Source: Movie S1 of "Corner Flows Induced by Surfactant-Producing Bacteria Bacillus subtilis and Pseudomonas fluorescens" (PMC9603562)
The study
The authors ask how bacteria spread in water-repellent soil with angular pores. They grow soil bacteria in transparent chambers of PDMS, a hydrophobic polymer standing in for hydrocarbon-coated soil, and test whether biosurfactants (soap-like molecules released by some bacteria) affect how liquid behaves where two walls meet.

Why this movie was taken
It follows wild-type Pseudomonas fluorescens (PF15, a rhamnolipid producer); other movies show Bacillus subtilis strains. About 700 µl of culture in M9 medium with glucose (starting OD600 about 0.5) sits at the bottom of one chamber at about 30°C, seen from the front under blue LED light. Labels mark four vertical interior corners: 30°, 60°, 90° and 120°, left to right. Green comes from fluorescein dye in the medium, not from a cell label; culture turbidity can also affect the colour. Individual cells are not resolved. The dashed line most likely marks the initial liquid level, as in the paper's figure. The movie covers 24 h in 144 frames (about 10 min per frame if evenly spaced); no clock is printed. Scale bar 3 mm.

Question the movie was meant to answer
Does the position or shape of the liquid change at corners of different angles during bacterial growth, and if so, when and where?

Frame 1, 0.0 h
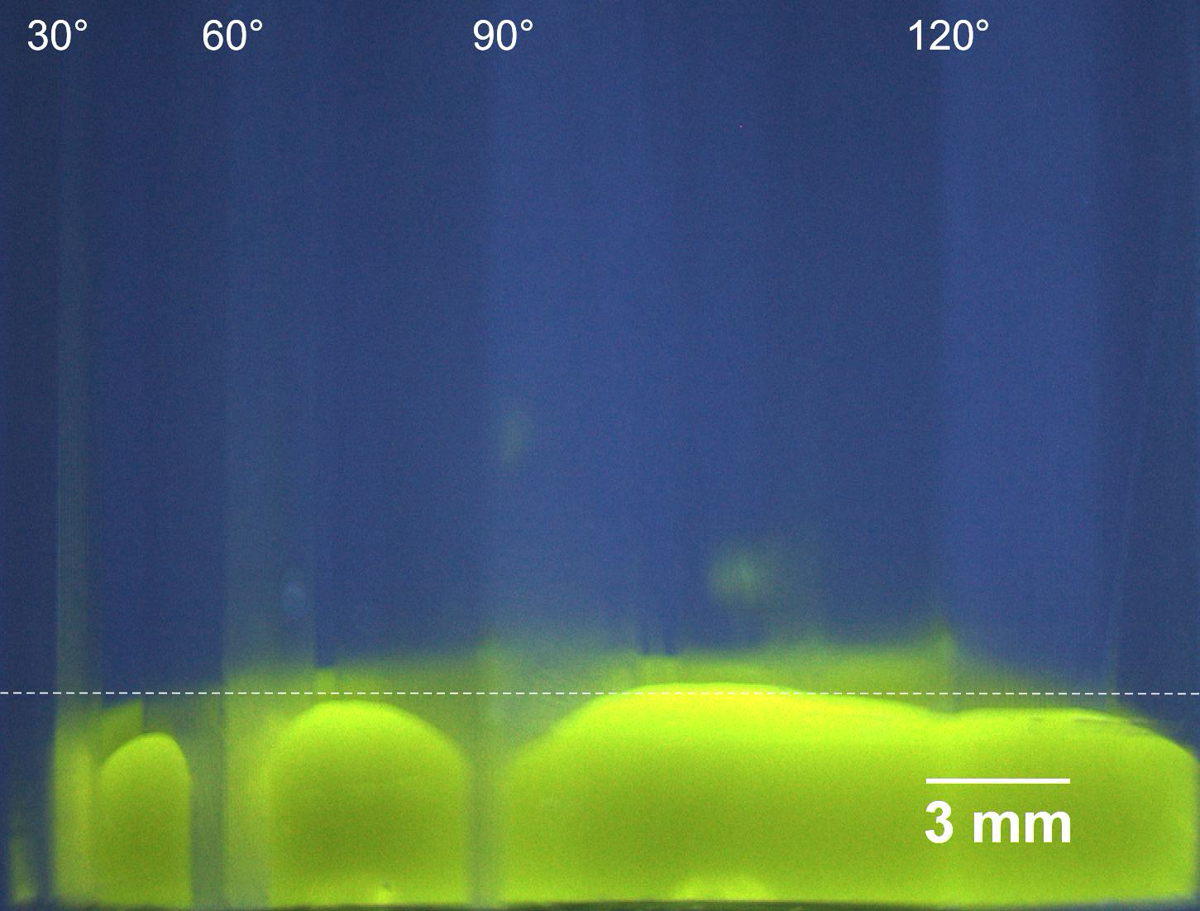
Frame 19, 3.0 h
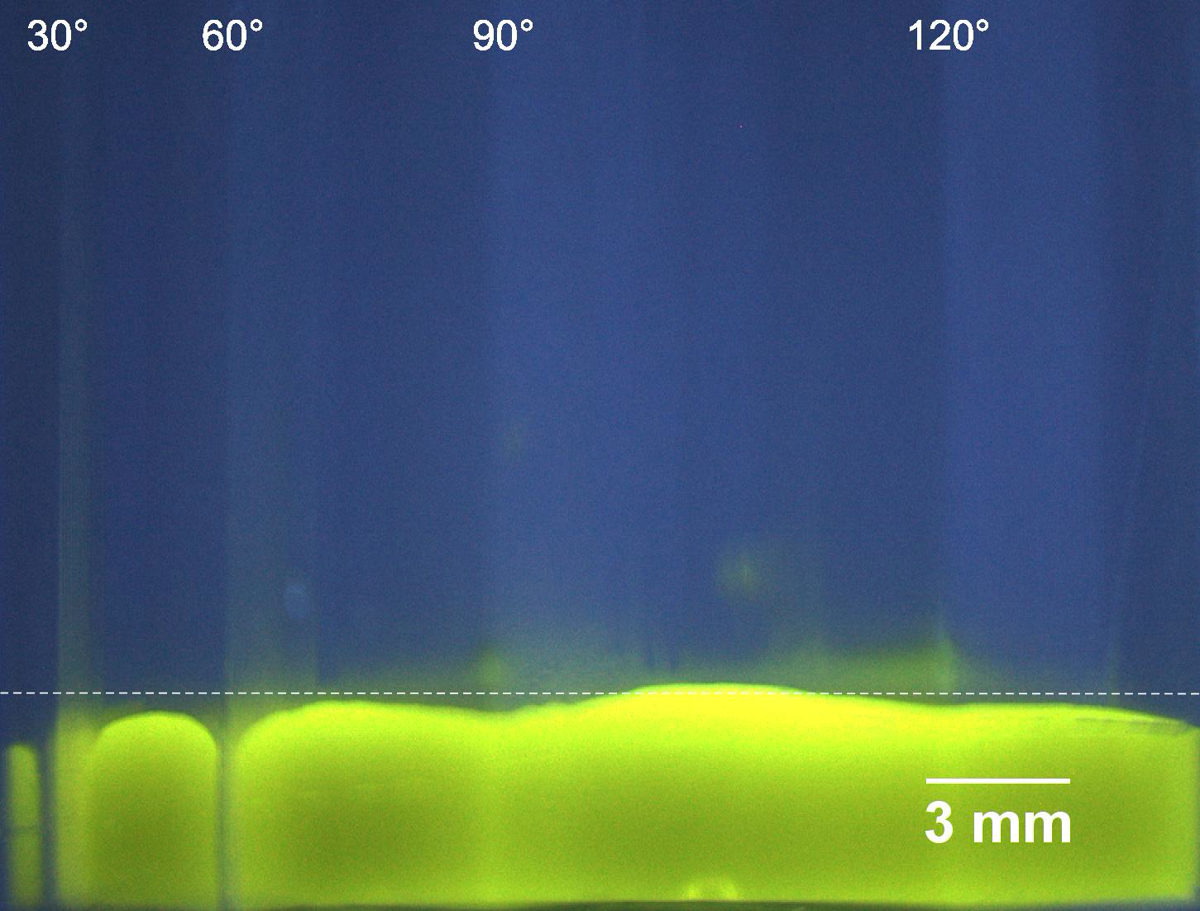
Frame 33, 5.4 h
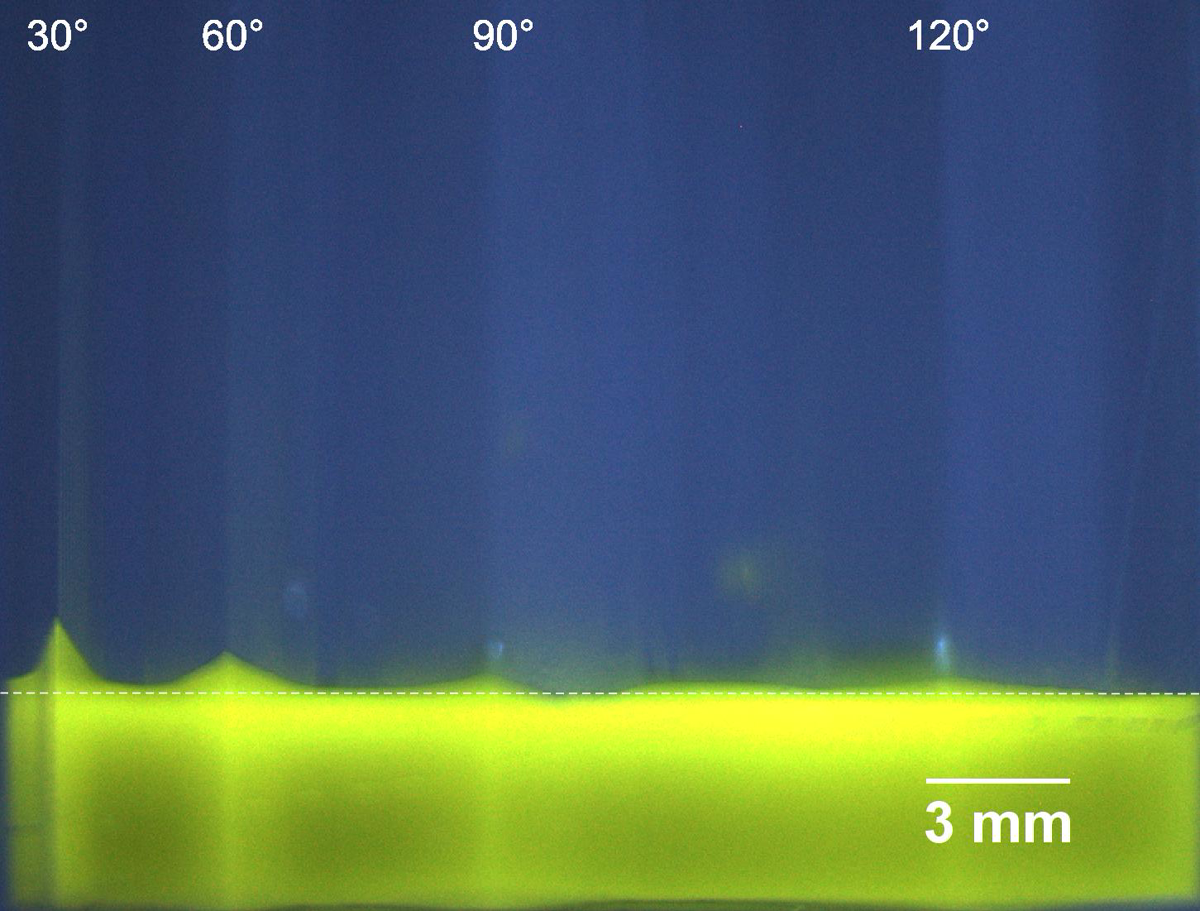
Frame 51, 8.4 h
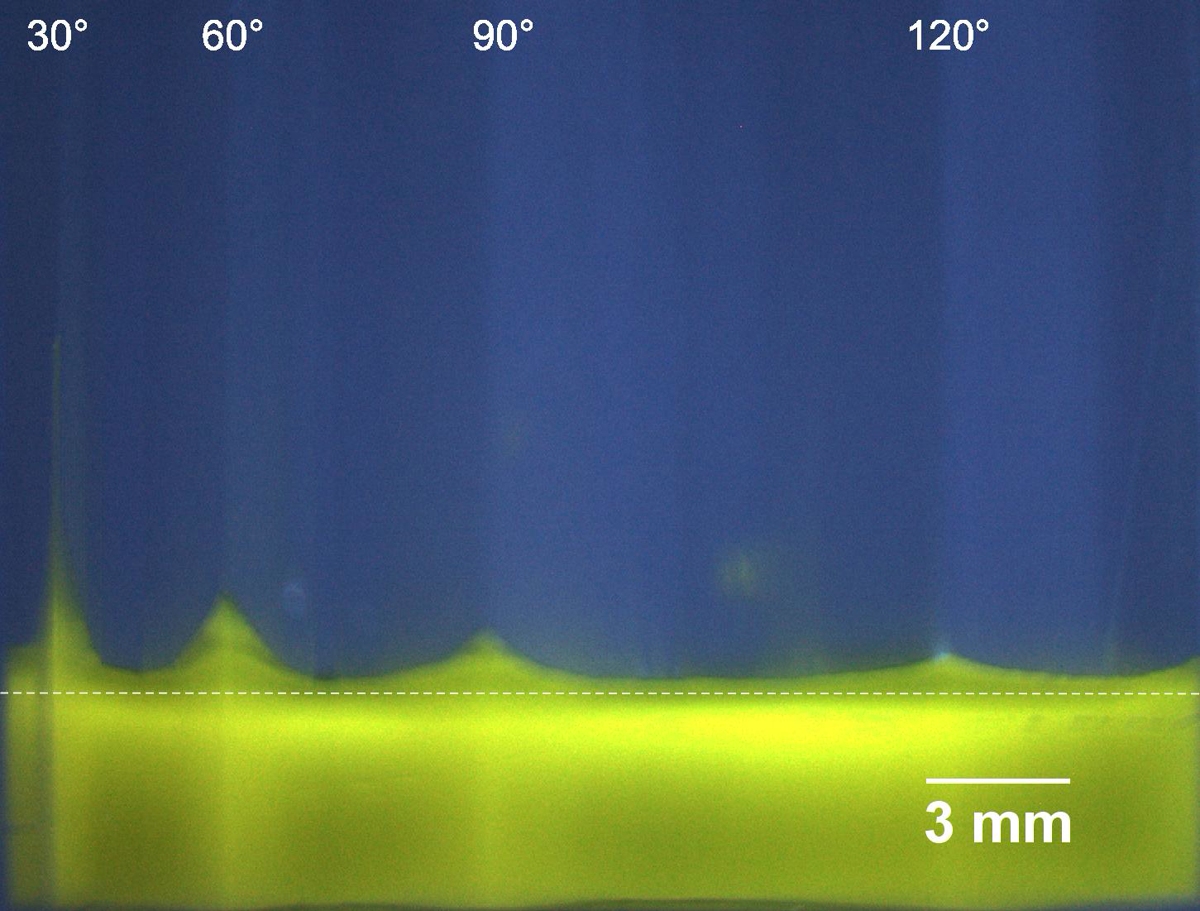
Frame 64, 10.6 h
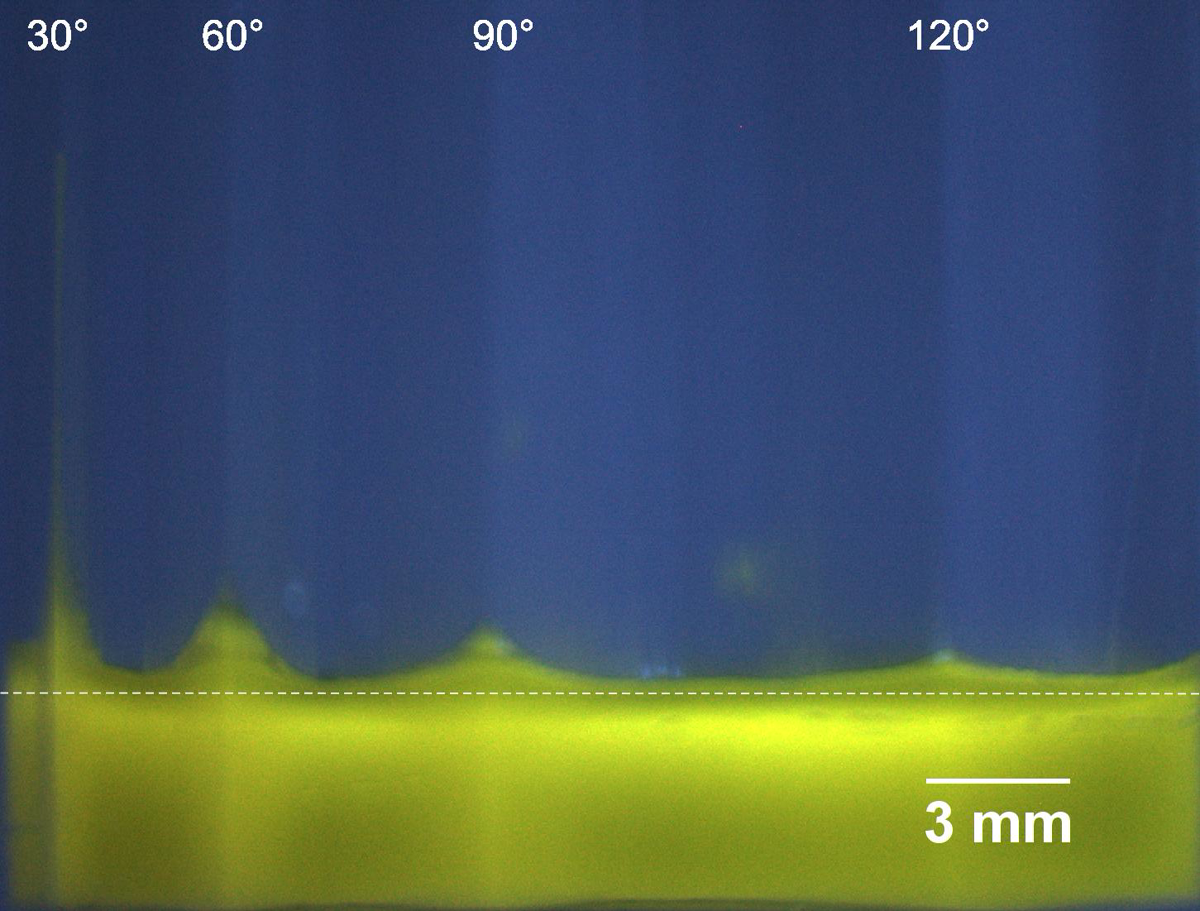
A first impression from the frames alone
Corner order reverses, making the chamber a built-in contact-angle gauge. Seen: the 90° gap closes first, then 60°, then 30°. After a nearly flat pool at about 4.5-4.7 h, the climb is greatest at 30°, then 60°, then 90° and 120°. Established: corner geometry amplifies both non-wetting and wetting, most strongly at sharp angles, so both effects should vanish near a contact angle of 90°. Inference: the flat moment dates this crossing without a separate measurement, and the reversed order favours one pool-wide contact angle over independent local changes. The late start of refilling could still include relaxation of pinned edges.

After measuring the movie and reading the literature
Corner order reverses, but gauge reading fails
As soil bacteria grow, their liquid fills the wide corner first and the sharp one last, then climbs highest in the sharp one, but part of its edge stays stuck, so the flat moment does not cleanly measure how wettable the walls are.

What speaks against the gauge comes first. No chamber angle was sampled, no sterile chamber was filmed, and only one chamber per strain and layout is available. The tests that could be run did not support an exact 90° clock.

The sequence itself is real. Liquid that does not wet a wall shuns sharp corners; liquid that wets it is drawn in. In the P. fluorescens movie, air strips fill at about 1.5 h (90°), 3.2 h (60°) and 4.0 h (30°); at 5.8 h the liquid stands 2.0, 1.3 and 0.7 mm high at 30°, 60° and 90°. Both producer movies that begin with open gaps show filling and then reversal (2 of 2; S4). The third producer movie is already risen. In the single surfactin-mutant movie the 60° corner refills at about 7 h, 30° never does, and nothing climbs. Filling a 60° corner therefore did not need surfactin there; whether sterile medium would do it is untested.

The pool does not flatten as one body. At 4.7 h the left half is level to 0.17 mm, the right spans 0.44 mm, and a hump has stayed fixed for about 3.5 h beside a rising corner. This is what a pinned edge looks like; stepped walls (Fig 7) could cause it. Computed capillary surfaces give 89° and 90° from the 30° and 60° corners at that time, but 93-100° from the 90° corner depending on which ridge is used. In the mutant, 60° and 90° stand at equal height, which one non-wetting angle cannot give.

The paper's own data agree only loosely. Tube angles reach about 91° at 8 h, over 3 h after the movie levels, though shaken, filtered tubes may differ from the chamber. In Fig 1, solutions measured near 90° already stand 1.3-1.7 mm up the 30° corner. In favour of a rough gauge, the chamber of Fig 3A levels near 8 h, as the tube angle predicts. Movie S1 does not match that figure, its stated source: about 5 h and 12 mm, against 9 h and 9 mm.

The likeliest account is a falling effective angle crossing corner thresholds, with pinning shifting the times; the cause is inferred. The source already links the 90° crossing to rise and shows the sign change at 30°. What it does not describe is the refill order and its reversal. This is a modest, textbook-consistent addition.

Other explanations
(a) One pool-wide equilibrium angle, with the flat moment equal to 90° (the reader's reading): about 7% as an exact gauge. For: 30° and 60° agree near flatness in S1; Fig 3A's chamber levels near 8 h, when the tube angle is about 91°. Against: 90° corner disagrees; fixed hump; in S3 60° and 90° stand at equal height (-0.69 mm each, frame 43), though one angle above 90° must put 60° lower; in Fig 1 solutions measured at about 90° already stand 1.3-1.7 mm up the 30° corner.
(b) Relaxation of badly filled, pinned edges without wettability change: about 15% as sole cause of the filling, and likely part of it. For: the mutant closes 60° while its tube angle stays about 107-117° to 18 h; S4 closes all gaps in about 40 min. Against: it cannot lift corners above the pool, so it cannot give the whole sequence.
(c) Added or condensed volume: not measured; predicts no opposite order.
(d) Display artefact: unlikely; edges move by millimetres in raw frames.

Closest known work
PMC9603562 (opened, source) is nearest: same chambers, the 90° crossing tied to rise, Fig 1 calibrating the 30° corner, Fig 6 giving the wetting-side order. Left as new: the order in which gaps refill, and its reversal within one movie.
PMC7665055 (opened in passages): capillary rise in grooves set by shape and contact angle; no bacteria, no reversal.
Not opened: Yang et al. 2021 PNAS (cited by the source; not returned by searches); PMC7482207 (abstract: pinning breaks the size order of pore filling); PMC8293227 (abstract: PDMS texture raises the static angle by about 20°, to about 135°).
Corner thresholds themselves are textbook capillarity (established knowledge).

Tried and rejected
Automatic gap width: missed visible gaps, discarded. First edge tracker: fooled by the smear in S3 and the scale bar at 120°; S3 angles from it discarded and heights redone with overlay. S1 30° readings before frame 25 and after about frame 42 are tracker failures; 60° and 90° readings from about frame 34 hit the table limit of 76°. Exact single-angle gauge: tested, failed. Splice: none seen. Nine searches (34-36 and repeats within them are seven in all) found no corner-reversal gauge; index covers open papers only.

